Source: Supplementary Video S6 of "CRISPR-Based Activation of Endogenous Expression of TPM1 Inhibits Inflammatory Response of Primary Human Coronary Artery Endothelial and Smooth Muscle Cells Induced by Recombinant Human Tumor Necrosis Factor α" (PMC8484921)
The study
The authors treat cultured primary human coronary artery endothelial cells with recombinant human TNFα, an inflammatory cytokine, and examine actin organisation, adhesion, cell-cell junctions and migration. They also alter expression of the actin-binding protein gene TPM1; this movie's caption mentions no such change.

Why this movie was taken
It follows living cells after 100 ng/ml TNFα. Baculoviruses were used to express actin-GFP (actin cytoskeleton) and talin-RFP (focal adhesion sites). Labels in the frames give actin-GFP as green and talin-RFP as red; the caption states the reverse, so follow the labels. Yellow or orange means both signals overlap. There is one main field, with a white-bordered inset at upper left that looks like an enlarged region; its source area is not stated. No untreated control is shown. Imaging began 15 h after treatment, one frame every 10 min for about 6.5 h (39 frames). No clock or scale bar is visible.

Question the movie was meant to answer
How do the edges of TNFα-treated cells, and the spaces and contacts between neighbours, change over time, and where are the actin and talin signals?

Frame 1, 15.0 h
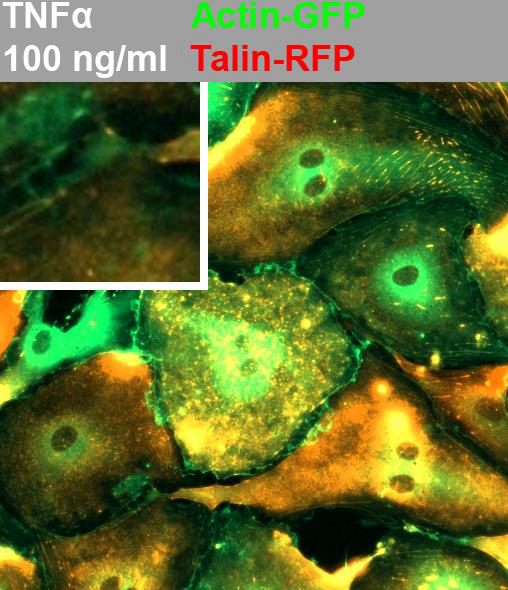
Coronary endothelial cells normally form a thin, sealed sheet lining the artery. Cadherin-based junctions, anchored to cortical actin, hold neighbours together, while talin links integrins to actin at focal adhesions and holds each cell to its substrate. In other endothelial work, TNFα acts over hours through NF-κB-driven gene expression and Rho-family signalling, remodelling actin and loosening junctions. This movie asks how edges and contacts behave once that response is established.

At 15 h the cells are still broadly spread and mostly closely apposed, but the sheet is not uniformly closed: a wide, signal-free space lies below the binucleate, triangular cell. The narrower dark seams are harder to read, since thin or weakly expressing lamellae could fill them. Actin is concentrated in an irregular, ruffled fringe around the central granular cell, suggesting active protrusion where it meets its neighbours. Talin forms short, aligned streaks among actin fibres in the upper binucleate cell, as expected of focal adhesions under tension. Elsewhere it is largely diffuse, probably a cytosolic pool brightened by thickness and overexpression. Actin-to-talin balance varies between cells, most likely reflecting uneven baculovirus expression. Without an untreated control, none of these features can yet be assigned to TNFα.

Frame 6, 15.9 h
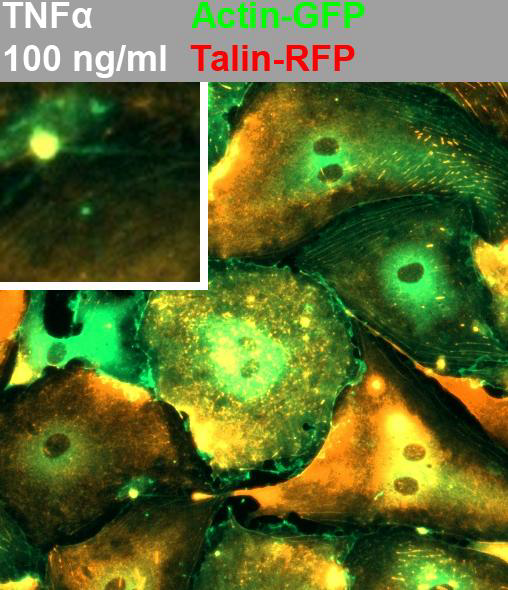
The cells are renegotiating their contacts, closing one gap while a withdrawing tail sheds a piece of itself. The wide space below the triangular binucleate cell is largely filled by 15.3 h, losing about nine-tenths of its area as the cell beneath sends an actin-rimmed, ruffled edge across it; narrow crevices reopen by 15.7 h. This is probably Arp2/3-driven lamellipodial spreading, so the gap was a dynamic opening rather than a permanent defect.

The triangular cell's broad, talin-rich tail, meanwhile, draws out into a spike, and its bright part forms a spindle strung on an actin thread from 15.3 h. Just beyond the spike's tip, the site enlarged in the inset, an actin-rich patch becomes isolated at 15.3 h, a bead at the end of the thread at 15.5 h, and a rounded body positive for both actin and talin by 15.7 h. This sequence resembles a migrasome, a membrane swelling that in other cells grows on a retraction fibre as the rear withdraws (PMC9950420). The patch could partly belong to the underlying neighbour, and without a membrane or tetraspanin marker its identity stays probable. TNFα's contribution remains untested here.

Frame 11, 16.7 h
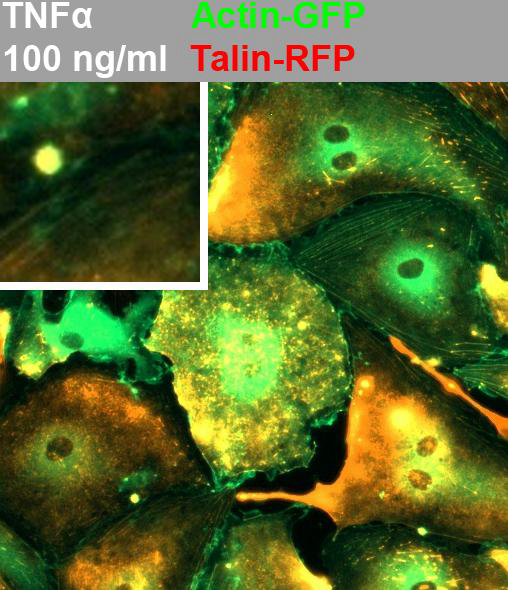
Retraction now outpaces spreading, and the contact between the central granular cell and the triangular binucleate cell fails. Crevices appear along it by 16.4 h; the lower ones merge into a clear gap within the next ten minutes, already near full size at 16.5 h, while one higher up opens and largely recloses. Both margins withdraw. The triangular cell's edge becomes smooth and concave, as expected of a cortex under tension between remaining attachments, whereas the central cell keeps an actin-rich, ruffled rim. Actomyosin pull probably exceeds local junction and adhesion strength here, though neither myosin nor cadherin is labelled.

The triangular cell's tail breaks from its talin-rich tip by 16.4 h, and that fragment is gone by 16.7 h. The actin thread to the rounded body fades by 16.5 h, yet the body stays in place. That fits a migrasome-like remnant better than a loaded adhesion: in other cells, retraction fibres break and leave migrasomes attached where they formed (PMC5674152). The neighbouring talin-rich cell also thins into a beaded, retreating strand, and a gap reopens among the cells below, so the earlier closure was temporary.

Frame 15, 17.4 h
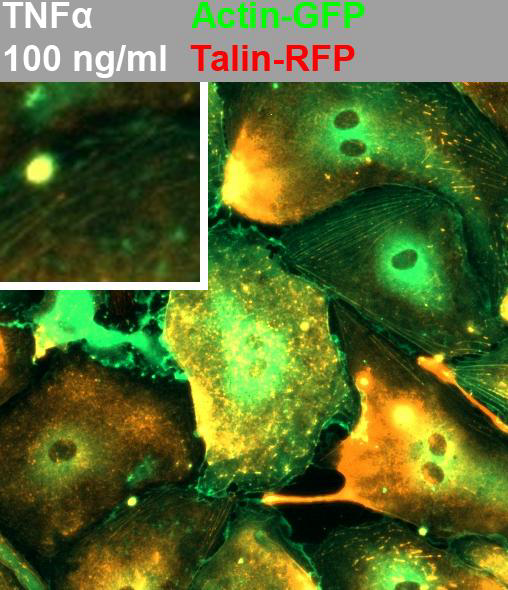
The cells are now retracting on some sides while spreading on others, so gaps shift rather than simply enlarge. The actin-rich cell left of the central cell first presses a ruffled lamella against it at 16.9 h, then draws in to a narrow, branched body. Its lamella breaks into beads and threads by 17.2 h, probably retraction fibres and membrane remnants left as the cortex contracts faster than its attachments release. A thin arm still touches the central cell at 17.4 h.

The central cell is becoming polarised: its left margin turns smooth and talin-rich and moves inward, while talin-poor, actin-rich lamellae extend at its top and lower right. The latter narrows the gap opened earlier beside the triangular cell, probably by Arp2/3-driven protrusion. Above, the binucleate neighbour's talin-rich end rounds and withdraws, leaving fine actin threads across the crevice. Meanwhile, a gap widens beneath the triangular cell's shortening tail. The actin–talin spot persists without spreading.

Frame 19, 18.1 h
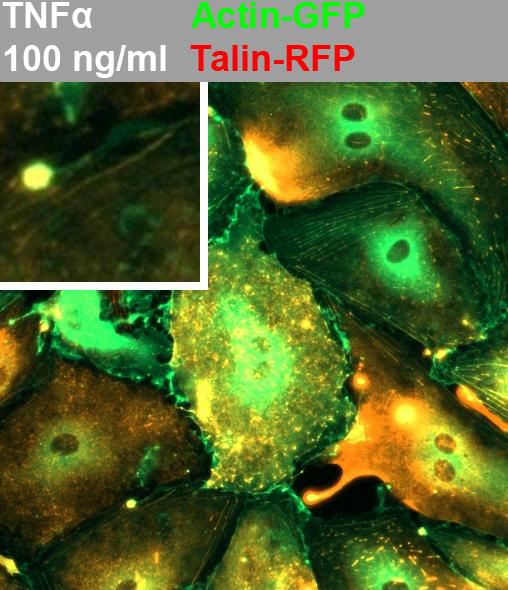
The cells are trading territory: where one withdraws, its neighbour advances, so spaces are refilled as they form. The upper binucleate cell's talin-rich end keeps pulling back, and the central cell follows with a talin-poor, actin-rimmed lamella, which narrows to a tongue against it by 18.1 h. Loss of contact probably frees the margin to protrude, through Rac and Arp2/3. In TNFα-treated umbilical vein endothelium, comparable but smaller cycles of gap and lamellipodium use this pathway to restore cadherin contacts (PMC12454053). The central cell also meets the triangular cell again, while a crevice along its lower left edge opens at 17.7 h and largely closes by 17.9 h.

The actin-rich left cell withdraws its thin arm by 17.7 h, then spreads a new lamella toward the central cell. The triangular cell's tail shortens faster from about 17.7 h, to a rounded, talin-rich tip. The right-hand talin-rich strand likewise rounds up at 17.9 h, pulling off an actin- and talin-positive body that has sat there since the start and leaving only a small new fragment beside it. Rounding suggests released tension and pooled cytosol rather than new adhesions. Voids remain beside the tail, and the inset's spot persists.

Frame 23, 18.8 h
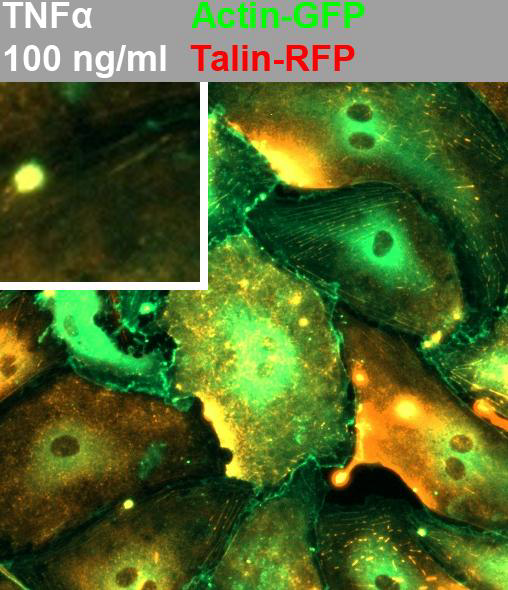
The cells keep exchanging territory, and the central cell now loses ground on two sides. Its upper tongue thins to a thread by 18.4 h and is gone by 18.6 h, while the actin-rich cell at upper left spreads a ruffled lamella into that space, its edge meeting the central cell and the fibre-rich cell. At its lower left, the central cell's margin becomes concave and talin-rich from 18.4 h and moves inward. The strip it gives up looks dark, but carries faint signal continuous with the left neighbour; that cell's thin, weakly labelled lamella is probably following, leaving narrow notches rather than an open gap. Bright talin again marks a withdrawing edge, probably thickened cytoplasm pooling as the cortex contracts rather than new adhesions.

The triangular cell's tail shortens to a knob on a short stalk, and its margin beside the central cell straightens. Ruffled, actin-rich edges from the central cell and the cell below close the void on the tail's upper side by about 18.6 h, but the larger one beneath stays open. The right-hand talin-rich strand retreats further, and the inset's spot persists, consistent with a detached remnant.

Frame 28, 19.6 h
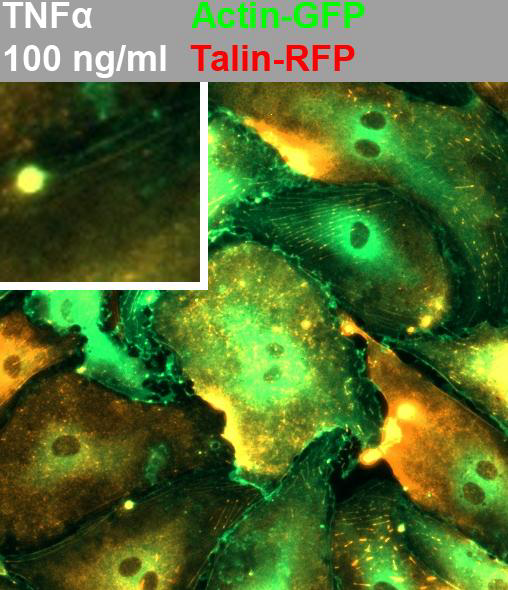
The triangular binucleate cell is now pulling away from the central cell, and its neighbours move into the space. Its nuclei shift away as its facing margin turns concave, while its upper corner stays behind and is drawn by 19.6 h into a thin, talin-rich spike. That corner is probably a lingering attachment resisting actomyosin tension. The lower tail shortens further, and bright talin pools in rounded masses near it, again suggesting retracted cytoplasm rather than focal adhesions.

The central cell follows with a talin-poor, actin-rich lamella from about 18.9 h. Its edge is scalloped by small openings, so contact is remade patchily. The cells below advance too, shrinking the void beneath the tail, but a narrow crevice appears along the triangular cell's opposite flank: closing one gap coincides with opening another.

The actin-rich left cell's lamella breaks into a perforated fringe, while the right-hand talin-rich strand disappears from view. The inset's spot is unchanged.

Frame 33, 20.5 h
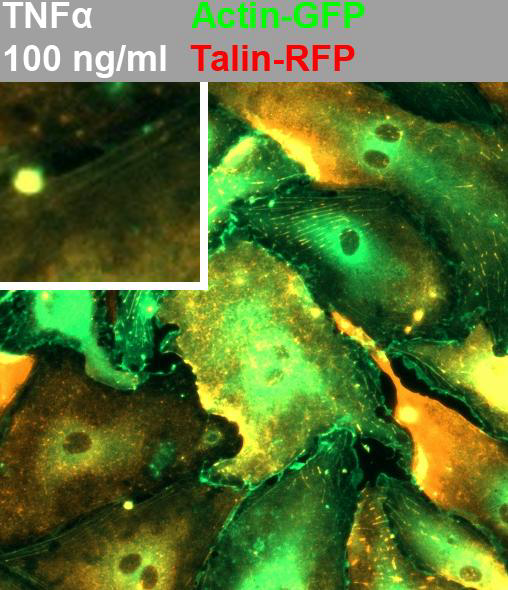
The triangular binucleate cell is now translocating away from the central cell, hauling its body along while its upper corner stays caught. Its tail knob merges into the flank by 20.0 h, supporting the idea that the talin-rich masses are retracted cytoplasm. The anchored corner stretches into a long, thin stalk with a swollen, talin-rich tip, as expected when a rear attachment releases more slowly than actomyosin pulls.

The central cell pursues it with a talin-poor, actin-rich lamella that reaches the retreating flank by about 20.0 h and, by 20.5 h, narrows the opening beside the stalk. The crevice on the stalk's opposite side widens, and the right-hand neighbour ruffles into it.

The central cell's rear meanwhile withdraws along its scalloped, talin-rich left margin, so advance and retreat now look like polarised migration. The left neighbour fills that bay with a rounded, weakly labelled lobe carrying an actin ring, so contact is largely kept there; small true gaps open only higher up, near the actin-rich cells. The upper-left actin-rich cell wedges between the fibre-rich and upper binucleate cells. The void below the triangular cell widens again to about 20.1 h, then shrinks by roughly half by 20.5 h. The inset's spot persists.

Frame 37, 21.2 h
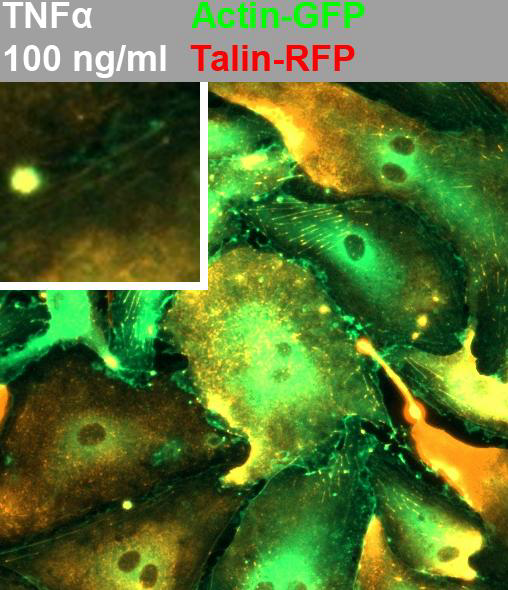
The triangular binucleate cell is still migrating away, and its rear anchorage is beginning to slip. The stalk thins into a straight, taut strand by 21.2 h, and its swollen tip is dragged toward the body, leaving actin-rich fragments behind. Actomyosin tension is probably peeling that attachment loose, though it has not detached completely.

The central cell loses the flank it had reached: its lower-right lamella withdraws from 20.6 h and breaks into beads and threads, while a gap widens beside the stalk. The cells below move into much of the void instead, and their margins close over the tip of the talin-streaked cell between them. The lower-right cell advances with its nucleus, its opposite margin becoming concave and talin-bright, another case of talin marking a withdrawing rear.

The left neighbour follows the central cell's retreating rear, which narrows to a talin-rich tail. A crevice opens between the upper binucleate and fibre-rich cells. The inset's spot persists.

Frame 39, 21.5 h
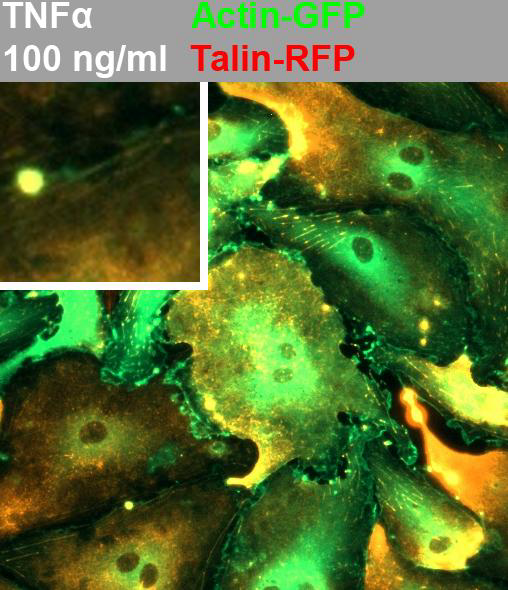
The triangular binucleate cell's rear attachment has now let go: its stalk recoils in steps, the tip leaving the central cell's edge by 21.3 h and drawing up almost against the bead at the stalk's base by 21.5 h. This fits actomyosin tension outlasting a weakening anchorage; the talin-rich beads are probably gathered cytoplasm.

The central cell sends a narrow, actin-rimmed tongue toward the vacated flank while losing contact elsewhere. Holes with actin beads open against the fibre-rich cell and the cell below. Its talin-rich tail thins as the left neighbour pushes its dim, rounded lobe further into the bay and an actin-rich ruffle follows the retreating margin above, so territory there changes hands without an obvious gap. Farther left, the actin-rich cell retracts its pointed tail; the lower-right cell's concave rear rounds off, and the upper binucleate cell's talin-bright end becomes more concave.

Gaps thus remain mobile to the end, moving with retraction and protrusion, and the inset's spot persists. Without an untreated control, the movie cannot show how much of this TNFα causes.

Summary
Endothelial cells stay a sheet when protrusion, contraction, junctions and adhesions balance. Here, 15–21.5 h after TNFα, that balance shifts constantly, so gaps open, close and move while the cells stay spread. By 15.3 h, an actin-rimmed edge largely fills an early gap beneath the triangular binucleate cell. That cell's tail narrows and, at its far end, leaves a bead on an actin thread that becomes a rounded actin- and talin-positive body by 15.7 h. The tail breaks from its tip by 16.4 h, and the contact with the central cell opens into a clear gap by 16.5 h. From 17 to 19 h, neighbours trade territory: withdrawing margins turn smooth and bright for talin, while advancing ones are ruffled, actin-rich and talin-poor. From about 19 h, the triangular cell moves away, stretching its caught corner into a stalk that lets go of the central cell's edge by 21.3 h and recoils. Actomyosin tension, Arp2/3-driven protrusion and weakened junctions probably explain this, but myosin, Arp2/3 and cadherin were not labelled.

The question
The movie answers this partly. Edges and spaces are well shown: the contact beside the triangular cell fails by 16.5 h, is remade by 18.8 h, and is pulled out into a stalk by 20.5 h that has recoiled by 21.5 h. Gaps relocate rather than accumulate. Some dark spaces, such as the bay behind the central cell, hold a neighbour's thin, weakly labelled lamella and are not gaps. Actin marks ruffled edges, fibres, and the threads and beads left in openings. Talin forms short streaks in some cells, best seen in the upper binucleate cell, but its brightest signal is diffuse in withdrawing ends, probably pooled cytoplasm. Overlap alone therefore does not identify adhesions. In TNFα-treated umbilical vein endothelium, gaps alternate with junctional lamellipodia that restore contact (PMC12454053), a plausible relative of what is seen here. But no untreated cells with these labels are shown; untreated cells in the companion phase-contrast movies also spread and migrate. Neither TNFα's effect nor junction state can be judged.

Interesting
The inset's actin- and talin-positive body is probably a migrasome or similar shed remnant, with moderate confidence. It arises at the end of a retraction fibre within about 20 minutes, stays after the thread fades, and lasts almost six hours with little change in displayed size. A companion movie's caption calls free bodies with both labels migrasomes. It is large, about half a nucleus wide, though saturation exaggerates this and a pinched-off tail fragment remains possible. Tetraspanin-4 labelling, a membrane dye and electron microscopy could decide.

Withdrawing margins repeatedly brighten for talin while advancing lamellae remain talin-poor (18.8 and 20.5 h). I am confident of the pattern, but less so of its meaning: it could be thick cytoplasm or real talin redistribution. Co-expressing an inert cytosolic marker for ratio imaging, with TIRF at the substrate, would separate these.

Several cells are binucleate, including the upper, triangular and central cells, and remain motile. This suggests failed cytokinesis or cell fusion, perhaps from culture ageing or viral expression. A companion movie already shows multinucleate cells 2 h after TNFα, so a late TNFα effect is an unlikely sole cause. Counting nuclei in untreated and untransduced cultures, and following divisions live, would test it.

